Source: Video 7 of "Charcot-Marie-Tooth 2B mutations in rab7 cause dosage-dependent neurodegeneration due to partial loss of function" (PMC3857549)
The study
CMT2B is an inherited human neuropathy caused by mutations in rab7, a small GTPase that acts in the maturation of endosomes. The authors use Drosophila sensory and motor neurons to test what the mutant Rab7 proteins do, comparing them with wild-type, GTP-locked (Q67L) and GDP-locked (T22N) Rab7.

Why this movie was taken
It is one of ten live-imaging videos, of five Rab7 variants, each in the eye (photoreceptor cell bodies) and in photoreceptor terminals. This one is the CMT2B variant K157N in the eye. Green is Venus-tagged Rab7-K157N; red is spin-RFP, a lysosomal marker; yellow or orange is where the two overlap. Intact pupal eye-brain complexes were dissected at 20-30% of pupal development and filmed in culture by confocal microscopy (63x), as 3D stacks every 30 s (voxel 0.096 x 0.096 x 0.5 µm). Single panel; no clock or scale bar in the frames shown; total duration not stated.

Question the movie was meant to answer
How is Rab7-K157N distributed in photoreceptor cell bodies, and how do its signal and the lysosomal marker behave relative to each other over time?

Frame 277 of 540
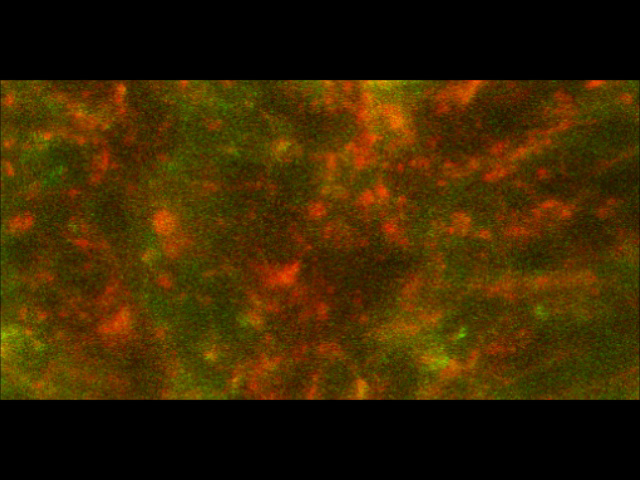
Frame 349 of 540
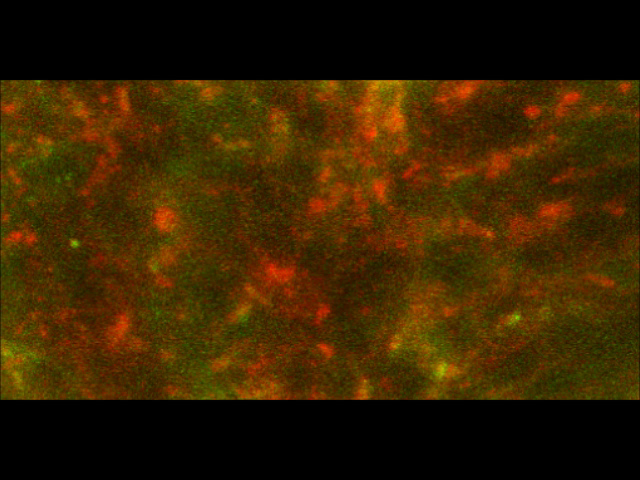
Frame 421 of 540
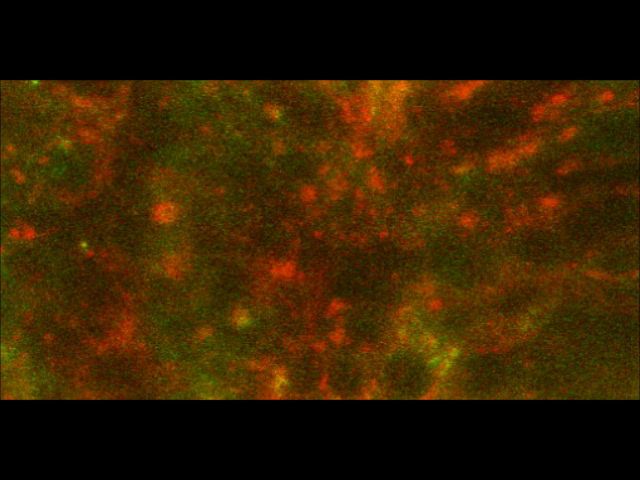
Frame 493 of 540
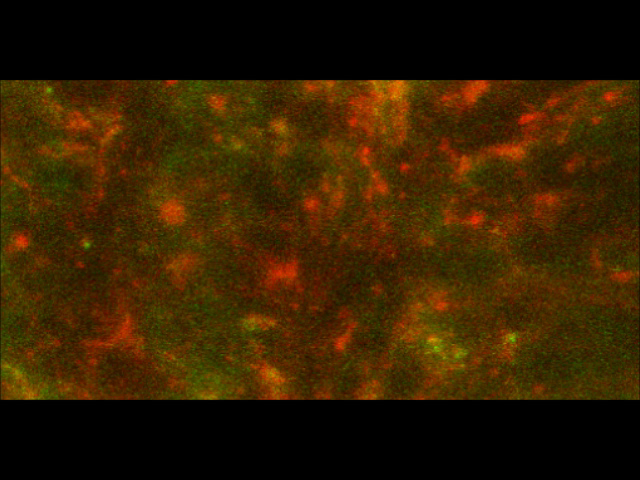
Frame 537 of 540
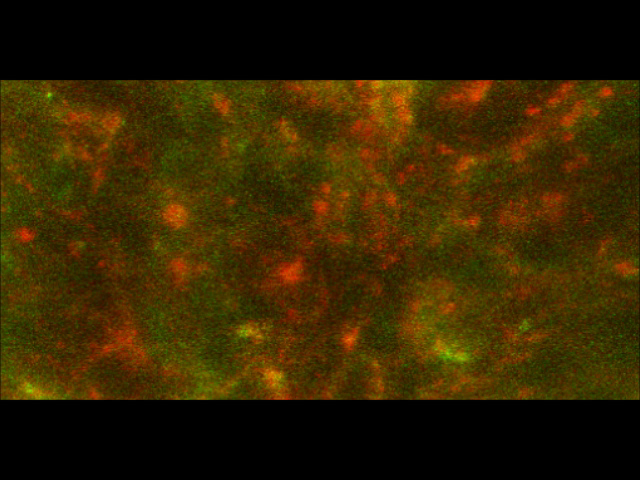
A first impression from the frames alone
Rab7-K157N occupies one end of a mixed body, and the Venus-rich end changes direction while the two markers stay together. Seen: Venus is offset from spin-RFP within this body, and the offset direction changes: below at 322, lower right at 337-349, right side at 399, left end at 460-493, left again at 506-537. The nearby round mixed body shows no comparable offset, so a fixed channel misregistration does not explain it. The two parts separate visibly at 475, yet remain linked or adjacent at 491-537. Inference: either one organelle with a Rab7-rich membrane domain, or a Rab7-rich endosome docked for a long time to a spin-RFP lysosome. The second would be a stalled or kiss-like contact, interesting for a Rab7 mutant in a fusion pathway. Established: Rab GTPases can form membrane domains, and Rab7 acts in tethering before fusion.

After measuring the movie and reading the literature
Image shift explains most of a rotating offset
A small spot carrying mutant Rab7 and a lysosome marker seemed to have a Rab7 end that changed sides, but the green image is shifted slightly right and down throughout the movie, and only one real change is left: in the last 20 minutes red lysosome material gathers on its right, in a second compartment or an extension that the movie cannot tell apart.

The claim is that a body carrying both Rab7-K157N and the lysosomal marker spin-RFP has a Rab7-rich end that points down, then right, then left, and that this may be a membrane domain or an endosome stalled against a lysosome. One body is at issue, over 49 distinct stacks, about 24 min.

Two limits first. One membrane cannot be told from two without the original z-stacks, super-resolution or EM. And a two-blob fit, the nearest test possible here, does not resolve a second body when the offset is largest: 0 of 8 stacks at frames 505-536.

Most of the direction change is not biology. Venus lies about 1 px below and 1.4 px right of RFP throughout, with the same sign in 5 of 5 eye movies. The round body used to exclude misregistration carries exactly this shift, (+0.99, +1.37) px; it is simply too large for the eye to see it. After correction the 'right side' phase around frame 399 disappears and 'lower right' falls to within about 1 px, the accuracy of the correction. A weak downward offset at 321-334 remains.

One change survives. From frames 388-420 to 505-536, RFP moves 3.2 px to the right of Venus (95% interval 2.5-3.8), beyond what coincident synthetic blobs give (SD 0.8 px per stack). Spin-RFP material with little Venus gathers on the right, with a gap at 438 and at 465-474. The two-blob fit exceeds the null in 4 of 12 stacks at 451-501, but a separate peak is seen in only 6 of 23 stacks from 438 on, and in 2 of 8 earlier stacks without the offset. A second, redder compartment is therefore my preferred reading at about 50%; a tubule or lobe, or one asymmetric organelle, stays open.

A stall caused by the mutant is untested and gets no support. The left body already carries spin-RFP, and offset changes this large occurred in 28% of 25 tracked K157N bodies, 56% of 16 in WT, 42% of 12 in Q67L, 26% of 23 in V162M and 0% of 7 in T22N, one movie each.

The paper does not report this; K157N was left out of its conversion analysis. The nearest opened paper describes lysosome tethers that rarely fuse and last longer with Rab7-Q67L (PMC9437119); Rab7/Arl8b kiss-and-run and endolysosome tubulation are also published. What is left is one ambiguous example behind a registration artefact.

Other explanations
1. One endolysosome extending a spin-RFP tubule or lobe to the right (about 0.25). For: bridge at f465-487, unresolved elongated shape at f505-536. Against: blob-like right end with a gap at f474.

2. One organelle with a lasting Rab7-rich membrane domain (about 0.15). For: graded green-to-red axis at f505-536, and no resolved second body in 8 of 8 of those stacks. Against: coincident peaks at f411; the claimed rotation is mostly registration.

3. Rab7-rich endosome in a stalled contact with a lysosome because of the mutant (about 0.05). For: side by side on and off from f438 to the end, about 11 min (23 stacks). Against: the left body is already spin-positive; the partner drops out and returns; changes this large are at least as frequent in WT and Q67L. Whether the display is one plane or a projection is not stated, so contact is unproven.

4. Unrelated overlap or change of focus in crowded tissue (about 0.05). For: second peaks also in 2 of 8 earlier stacks. Against: sustained over many stacks.

Movement between channel scans does not explain it: registration varies by only 0.2 px between stacks. Scan mode is not stated in the passages read.

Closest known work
Nearest: PMC9437119 (opened), live HeLa lysosomes: tethers rarely lead to fusion and untether later; Rab7-Q67L lengthens them. Same: neighbouring late endocytic bodies staying together without clear fusion. Differs: LAMP1, 120 s windows, no CMT2B result in the passages read. Left as new: only that one such pair or lobe may exist in one fly photoreceptor with K157N.

PMC5379943 (opened): Rab7/Arl8b kiss-and-run, and STED of the two on distinct regions of one ring. Differs: cell lines, Arl8b rather than spin.

PMC5026700 (opened): kissing, fusion and tubulation of endolysosomes in NRK cells; no Rab7 mutant.

PMC8186482 (opened): tethering and pore formation by EM in HeLa cells.

PMC7073467 (abstract in search only): SKIP/Arl8b removes Rab7 from hybrid compartments.

PMC3857549 (source, opened): green-to-red conversion only.

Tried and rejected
Rotating domain at f334-420: rejected after registration correction. Round body as proof of no misregistration: rejected; it carries the global shift. Noise alone for the late shift: rejected by injected blobs and bootstrap. Red bleed-through into green: median green/red only about 0.05 at the brightest red pixels. Two resolved bodies throughout the late phase: not supported, 0 of 8 stacks at f505-536; the null there is broad because crowded backgrounds also favour a second blob, so this is a weak test in both directions. Mutant-specificity: not supported, though automatic tracks in crowded fields include neighbours and numbers are small. Beads and raw z-stacks are not available.

